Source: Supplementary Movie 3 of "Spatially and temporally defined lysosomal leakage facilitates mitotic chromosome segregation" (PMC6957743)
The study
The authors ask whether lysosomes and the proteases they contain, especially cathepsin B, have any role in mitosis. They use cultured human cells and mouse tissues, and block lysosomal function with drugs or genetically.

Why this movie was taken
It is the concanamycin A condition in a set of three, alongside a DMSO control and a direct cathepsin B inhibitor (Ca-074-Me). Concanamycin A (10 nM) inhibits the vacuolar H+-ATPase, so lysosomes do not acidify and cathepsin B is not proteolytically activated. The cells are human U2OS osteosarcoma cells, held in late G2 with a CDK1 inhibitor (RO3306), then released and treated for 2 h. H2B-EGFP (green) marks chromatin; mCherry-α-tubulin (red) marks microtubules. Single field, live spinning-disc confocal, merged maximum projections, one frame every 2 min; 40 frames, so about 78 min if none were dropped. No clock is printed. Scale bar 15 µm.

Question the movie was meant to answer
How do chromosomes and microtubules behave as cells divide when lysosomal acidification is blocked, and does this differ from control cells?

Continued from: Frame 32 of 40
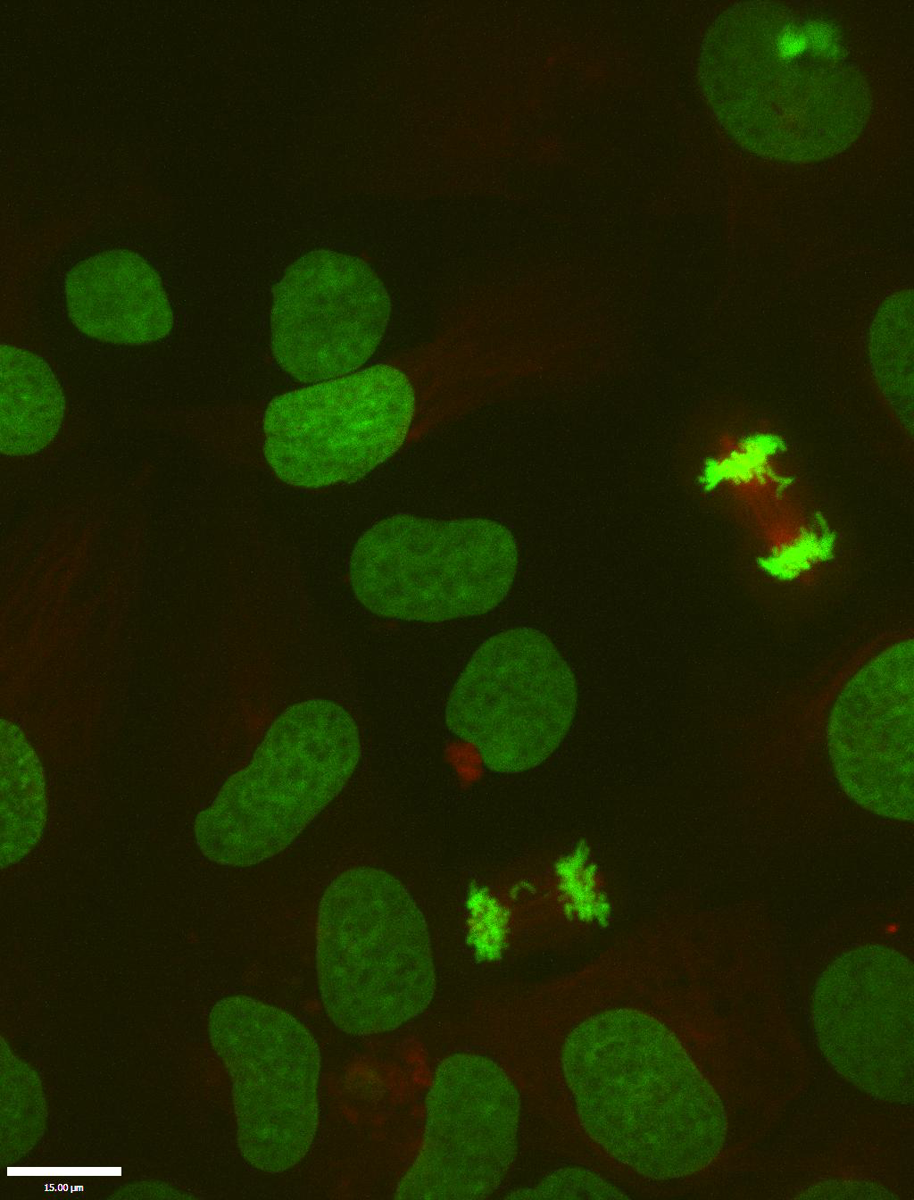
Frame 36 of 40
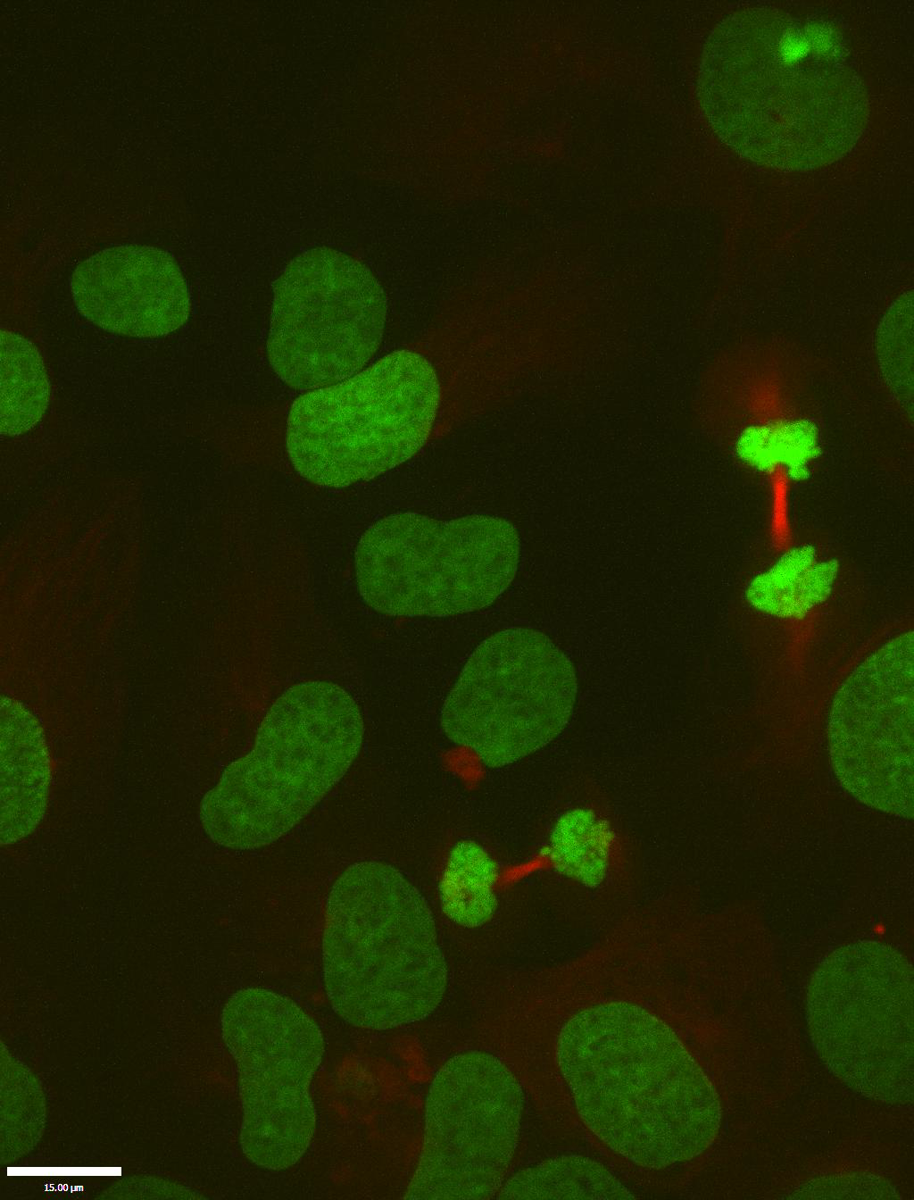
Both younger cells are moving from late anaphase into telophase and are probably furrowing, so remodelling of the central spindle continues with lysosomal acidification blocked. At 62 minutes tubulin fills a broad, dim midzone. By 66 it is a dense, narrow bundle, which fits antiparallel microtubules cross-linked by PRC1 and squeezed by an actomyosin ring, although neither the ring nor the membrane is labelled. Sister masses spread to about 18 µm apart in the right-hand cell and 15-16 µm in the lower one. The right-hand cell also gains tubulin on the far sides of its masses, probably as interphase arrays regrow. The H2B masses lose their projecting arms and round up, an early step toward nuclei.

The lower cell's stray chromatin becomes two rods in line at 64 minutes, one of them over the midzone microtubules. By 66 one piece has reached each mass, and the left one merges with it. Late disjunction of a sister pair therefore looks likelier than a single merotelic chromatid, although a stretched chromatid that broke would look similar. The right-hand piece does not merge smoothly: at 70 minutes it is a compact body at its daughter's inner edge and could be incorporated or become a micronucleus.

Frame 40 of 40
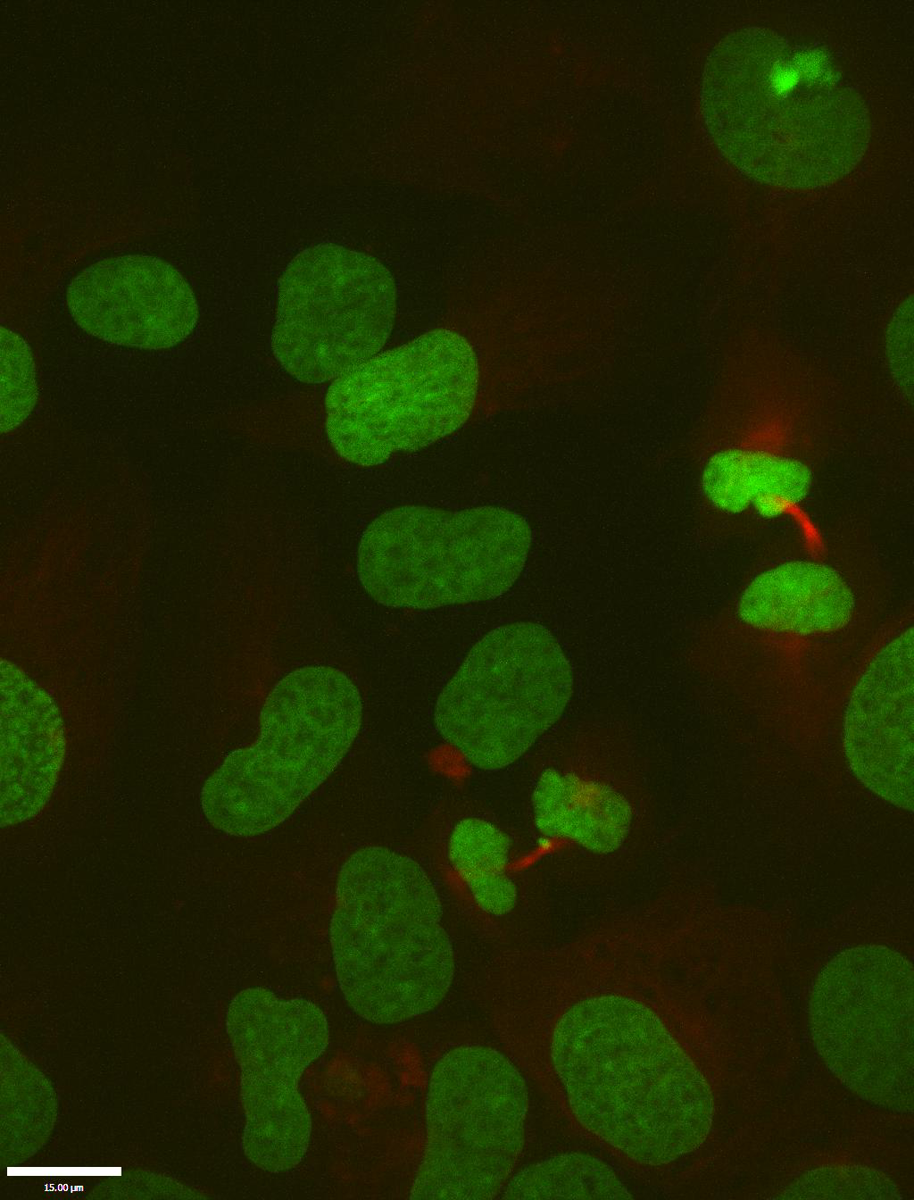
The two younger cells are rebuilding daughter nuclei while an intercellular bridge still probably joins each pair, so with lysosomal acidification blocked all three divisions have reached telophase or beyond. Separation has stopped: the right-hand cell's sister masses peaked near 19 µm apart at 72 minutes and are now about 16.5, and the lower cell's have drawn in from nearly 16 to about 14.5. The right-hand cell's midzone bundle bends and thins, fitting a maturing midbody that no longer pushes its respreading daughters apart. H2B dims and outlines smooth and enlarge, as expected if chromatin decondenses inside new envelopes. Abscission is not seen; in other human cells it often takes an hour or more.

In the lower cell, the small chromatin body has detached from the right daughter's edge since 72 minutes and stays apart, against the midzone bundle. It remains compact and bright while the main nuclei dim. This chromatin failed to rejoin, probably as a lagging chromatid or fragment, and a micronucleus is likely, though its envelope is unlabelled.

A neighbour at the left margin now has coarsely granular chromatin and a tubulin focus at its nuclear rim, so another cell is probably entering prophase.

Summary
Releasing the CDK1 block lets these U2OS cells resume mitosis, and three divided their chromosomes despite concanamycin A. One was in late prophase at 0 min. It probably lost its nuclear envelope by 4 min, aligned its chromosomes by about 16, separated its sisters by 26 and began decondensing chromatin at 36-42. Its daughter nuclei then enlarged and smoothed.

Two others condensed more slowly, probably losing their envelopes at about 28-32 min. Their centrosomes formed tubulin-rich asters and bipolar spindles, which gathered the chromosomes into plates. Both separated their sisters by 58 min, presumably once the checkpoint released APC/C and separase cut cohesin. Their midzone microtubules narrowed into dense bundles by 66 min, and their daughters were reforming nuclei by 78 min, still probably joined by bridges.

The lower cell left chromatin between its sister masses from 58 min. It divided into two pieces; one merged with a daughter by 68, and the other was still separate at 78. Most neighbours stayed in interphase, though one at the left margin was probably entering prophase by the end. Abscission was never seen, and the first cell's cytokinesis was unreadable because its tubulin signal was too weak.

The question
With lysosomal acidification presumably blocked, chromosomes still condense, align and separate (frames 1-15, 18-32), and microtubules still build bipolar spindles and midzone bundles (frames 18-40). Estimated envelope breakdown to anaphase took about 22-30 min. In the companion DMSO movie three divisions took roughly 16-40 min, so there is no sign of a drug-induced arrest. Slow prophase is not a clear difference either: one DMSO nucleus stayed granular for 64 min without breaking down.

What differs is what lies between the sisters. One of three divisions here left chromatin behind (frames 30-40); none of the three DMSO divisions did visibly, although one is partly hidden by overlapping nuclei. In the Ca-074-Me movie, a well-viewed division had chromatin strands and small pieces between its sisters in early anaphase, most of them gathered into the masses by the end. This direction fits published work in which cathepsin B released from lysosomes near chromatin supports accurate segregation [PMC8909281]. It is not proof: 18% of control U2OS cells in another live study left mitosis with lagging or misaligned chromosomes [PMC2408436], so one in three is within chance. Neither lysosomal pH nor cathepsin B activity is reported here.

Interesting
1. The lower cell's stray chromatin ends beside or within its midzone bundle (frame 40). It may become a micronucleus or, if trapped in the bridge, delay abscission through Aurora B. Its persistence to 78 min is clear; its fate is not. Longer imaging with CENP-A, lamin B and membrane markers would separate a centromere-bearing chromatid from a fragment.

2. The cell that made the error also had the closest centrosomes: about 2-4.5 µm apart in projection at 24-28 min (frames 13-15), against about 12-15 µm in the right-hand cell around its breakdown. Closely spaced poles raise improper attachments in other cells [PMC8629432], so centrosome position could explain the error without any lysosomal effect. The distance is only projected, and the link is a guess. Three-dimensional pole tracking across many DMSO and concanamycin A cells would test it.

3. The dense H2B clump in the upper-right nuclear notch persists and moves with that nucleus throughout (frames 1-40). It could be an engulfed corpse that unacidified lysosomes cannot digest, but this is speculative; a dead cell stuck on top fits too. LAMP1 labelling, z-sections and drug washout would distinguish them.

